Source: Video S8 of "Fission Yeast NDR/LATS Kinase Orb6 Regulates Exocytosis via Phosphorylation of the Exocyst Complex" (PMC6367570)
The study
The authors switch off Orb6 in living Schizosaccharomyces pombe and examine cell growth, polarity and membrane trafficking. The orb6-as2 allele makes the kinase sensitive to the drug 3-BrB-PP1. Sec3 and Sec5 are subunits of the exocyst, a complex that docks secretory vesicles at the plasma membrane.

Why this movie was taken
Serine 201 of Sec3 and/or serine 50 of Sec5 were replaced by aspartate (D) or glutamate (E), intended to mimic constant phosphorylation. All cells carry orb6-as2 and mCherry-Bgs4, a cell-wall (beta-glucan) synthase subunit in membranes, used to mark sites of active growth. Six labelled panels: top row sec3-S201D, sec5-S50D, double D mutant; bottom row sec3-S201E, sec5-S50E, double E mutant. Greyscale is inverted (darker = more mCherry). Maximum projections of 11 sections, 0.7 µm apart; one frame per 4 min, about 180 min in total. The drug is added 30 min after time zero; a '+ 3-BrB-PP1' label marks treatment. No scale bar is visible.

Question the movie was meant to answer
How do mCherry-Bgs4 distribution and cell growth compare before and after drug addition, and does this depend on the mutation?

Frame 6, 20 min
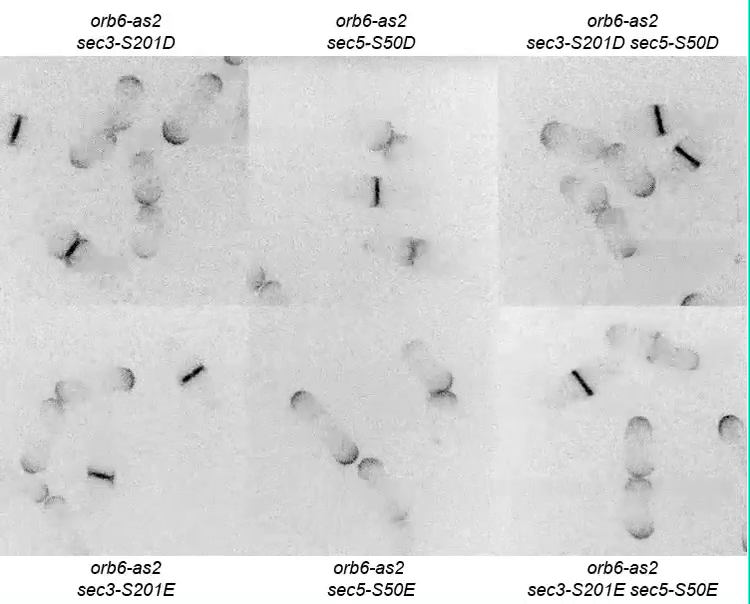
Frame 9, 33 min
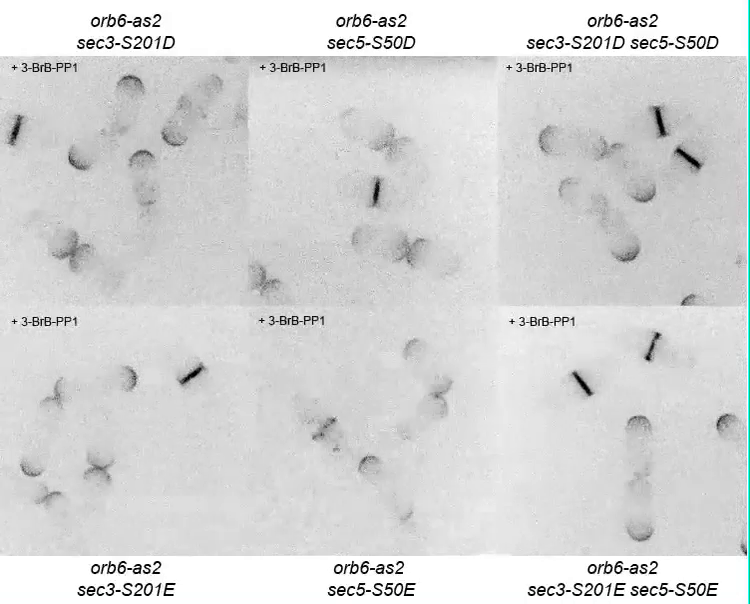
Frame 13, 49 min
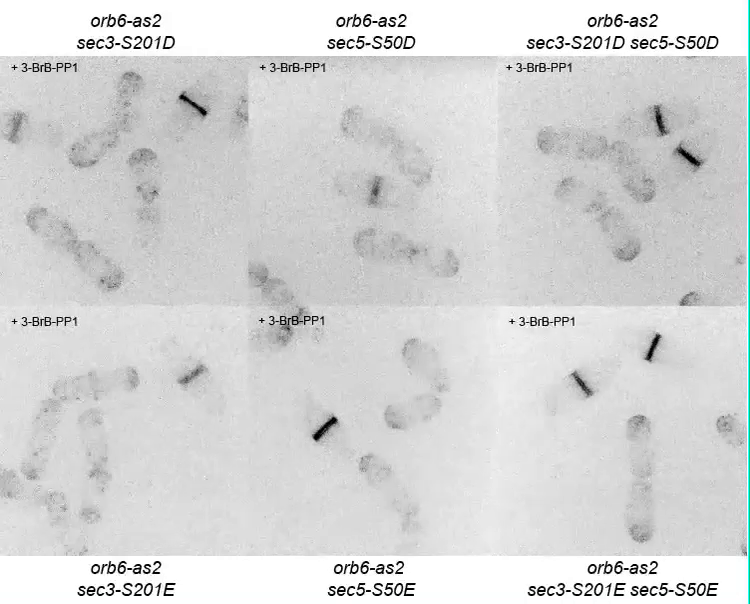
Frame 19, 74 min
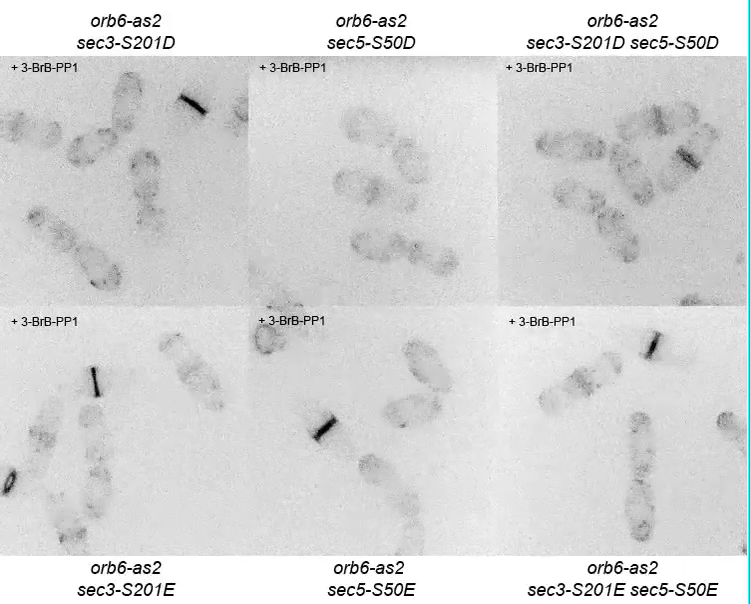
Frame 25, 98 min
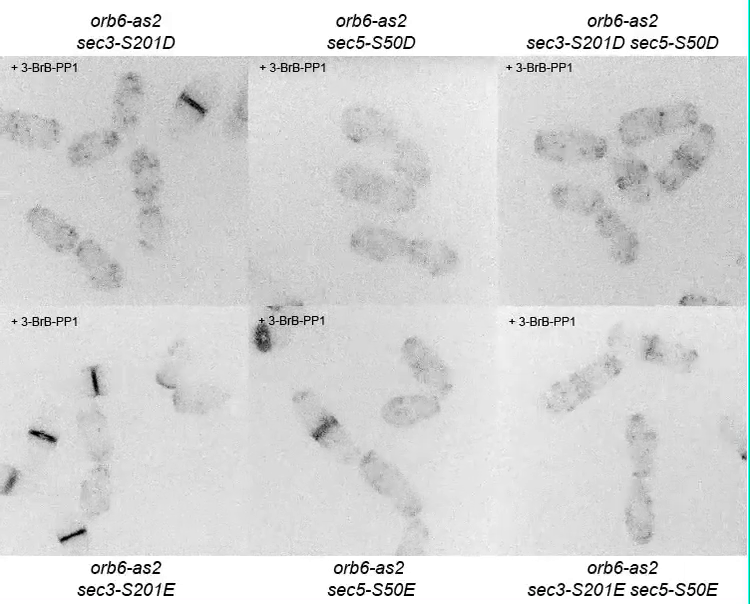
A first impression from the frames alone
A gap with no septum openings: only septa already opening when the drug arrives finish promptly. Frames: several septa split between 0 and 29 min. After drug arrival no clear new opening starts until the sec3-S201E hinge at about 86 min. Two sec3-S201D septa look equally dense at 0 min: one begins opening at 20 min and completes across drug addition, while the other fades by about 49 min without opening. Inference: an Orb6-dependent step may act very late, within minutes of splitting, after septum synthesis is complete. The step could be release or activation of the digesting enzymes instead of septum construction. Few septa were available, so chance is possible.

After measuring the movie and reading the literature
Finished septa stay shut after Orb6 inhibition
In this movie, none of seven yeast septa still shut when the kinase Orb6 was switched off opened during the next 50 minutes, and those that opened later did so late and unevenly, although their dividing walls looked complete.

A fission yeast cell divides by building a wall (septum) across its middle, then digesting the central layer so that the daughters round up and part. The first reader saw a gap in partings after Orb6 was switched off and proposed that Orb6 acts at the last step.

What was not tested comes first. No movie adds drug at known septum ages, follows an untreated Bgs4 septum to opening in these mutants, or shows the digesting enzymes. Cause and mechanism are therefore inferred.

The gap is real. Five septa open at about 12-25 min, before the drug label at 29 min. Seven septa are then still shut. 0 of 7 open by about 78 min. One (sec3E right) hinges at about 81 min, four notch or swing at about 135-172 min, and two cannot be scored late. This is an uneven delay more than an absolute block.

Several measurements cut against the stronger reading. In wild type with drug, 3 of 3 septa take about 56-72 min from CRIB bar to opening. By that clock few septa were due just after drug, EE top was not overdue at 81 min, and sec3E right was only about 10-25 min late. The two sec3D septa are equally dark but near saturation, and Bgs4 leaves the shut one about 12 min after the other, so they are probably not the same age. Bgs4 leaves shut septa anyway.

Controls support an Orb6 effect. In methanol, 5 of 5 followed septa open. In orb6-as2 without the Sec3/Sec5 changes, 2 of 2 septa dense at the first drug frame lose Bgs4 without opening, and 0 of 5 formed after drug part cleanly, though one cell tilts late.

What it means: 3 of 3 septa closed at least 25 min before drug were not opened promptly, so a need for Orb6 extends past visible disc closure. 'Within minutes of splitting' is not resolved; the bracket is about 20 min at best, and drug effects on tips take 12-15 min. Enzyme delivery, enzyme expression and late wall maturation are not separated.

This is not new biology. The source paper says septum formation proceeds without Orb6 and Orb6-dependent exocytosis is later needed to secrete hydrolases. Its Fig 1A shows an unopened septum to 360 min. Nunez 2016 places Orb6 re-activation after septum closure. Only coarse single-cell timing is left. Figures 3-5, S2, S3, S5 and mmc13 were not viewed.

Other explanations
1. No septa due, or chance. For: few were due before ~40 min; seven septa, six strains pooled. Against: up to 6 of 7 were due by ~72 min and 0 opened by ~78; DD right opened ~75 min late or more; S5 and S1 agree. As the full explanation ~10%.

2. Solvent, off-target drug effect, handling or light. Against: 3 of 3 wild type + drug and 5 of 5 methanol septa open. Light dose and marker differ between movies. ~4%.

3. Orb6 needed earlier (secondary-septum maturation, or hydrolase expression through Sts5), effect seen late. For: separation defect suppressed by sts5 deletion. Disc closure does not prove wall synthesis is finished: Bgs4 is still present. Not excluded, ~35%, overlapping the best explanation in outcome.

4. Fading Bgs4 hides openings. Against: unbroken rod outlines until >=135 min in DD top, DD right, EE left, S5E new. For: 2 of 7 not scorable late. ~5%.

5. D/E mutations cause the block. Against: S5 and S1 lack them. ~2%.

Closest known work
PMC6367570 (source; opened): same block and mechanism proposed; opening times not plotted in what I viewed.

PMC5011436 (Nunez 2016; opened by keyword), the nearest other paper: Orb6-as2 inhibition raises septation index, suppressed by sts5 loss; states Orb6 is repressed by SIN until septum closure and its re-activation then promotes separation (citing Gupta 2014, not opened). Differs: population assays, no single-cell timing in passages read.

PMC3224761 (opened by keyword): SIN inhibits the Orb6 pathway during cytokinesis; no drug timing.

Abstract only: PMC10468069 (TORC1, Cbk1 and budding-yeast separation), PMC12578440 (septins and exocyst at the division-plane rim), PMC3386988 (sec3 in secretion and division).

Left as new: only a coarse single-cell timing, from 3 septa.

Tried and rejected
- Equal darkness as proof of equal age of the sec3D pair: rejected, near saturation and Bgs4 lost ~12 min apart.
- Bgs4 fading as opening readout: rejected, shut septa fade too.
- Permanent block: rejected, 5 of 7 septa open or notch late.
- Poisson test: no weight, supply of due septa not constant.
- S5 pre-drug opening rate: unusable, frames 1-8 are essentially one frozen image.
- Fig S1E as an untreated Bgs4 clock: ends before opening.
- First trace script stopped with an error; rerun in a check.

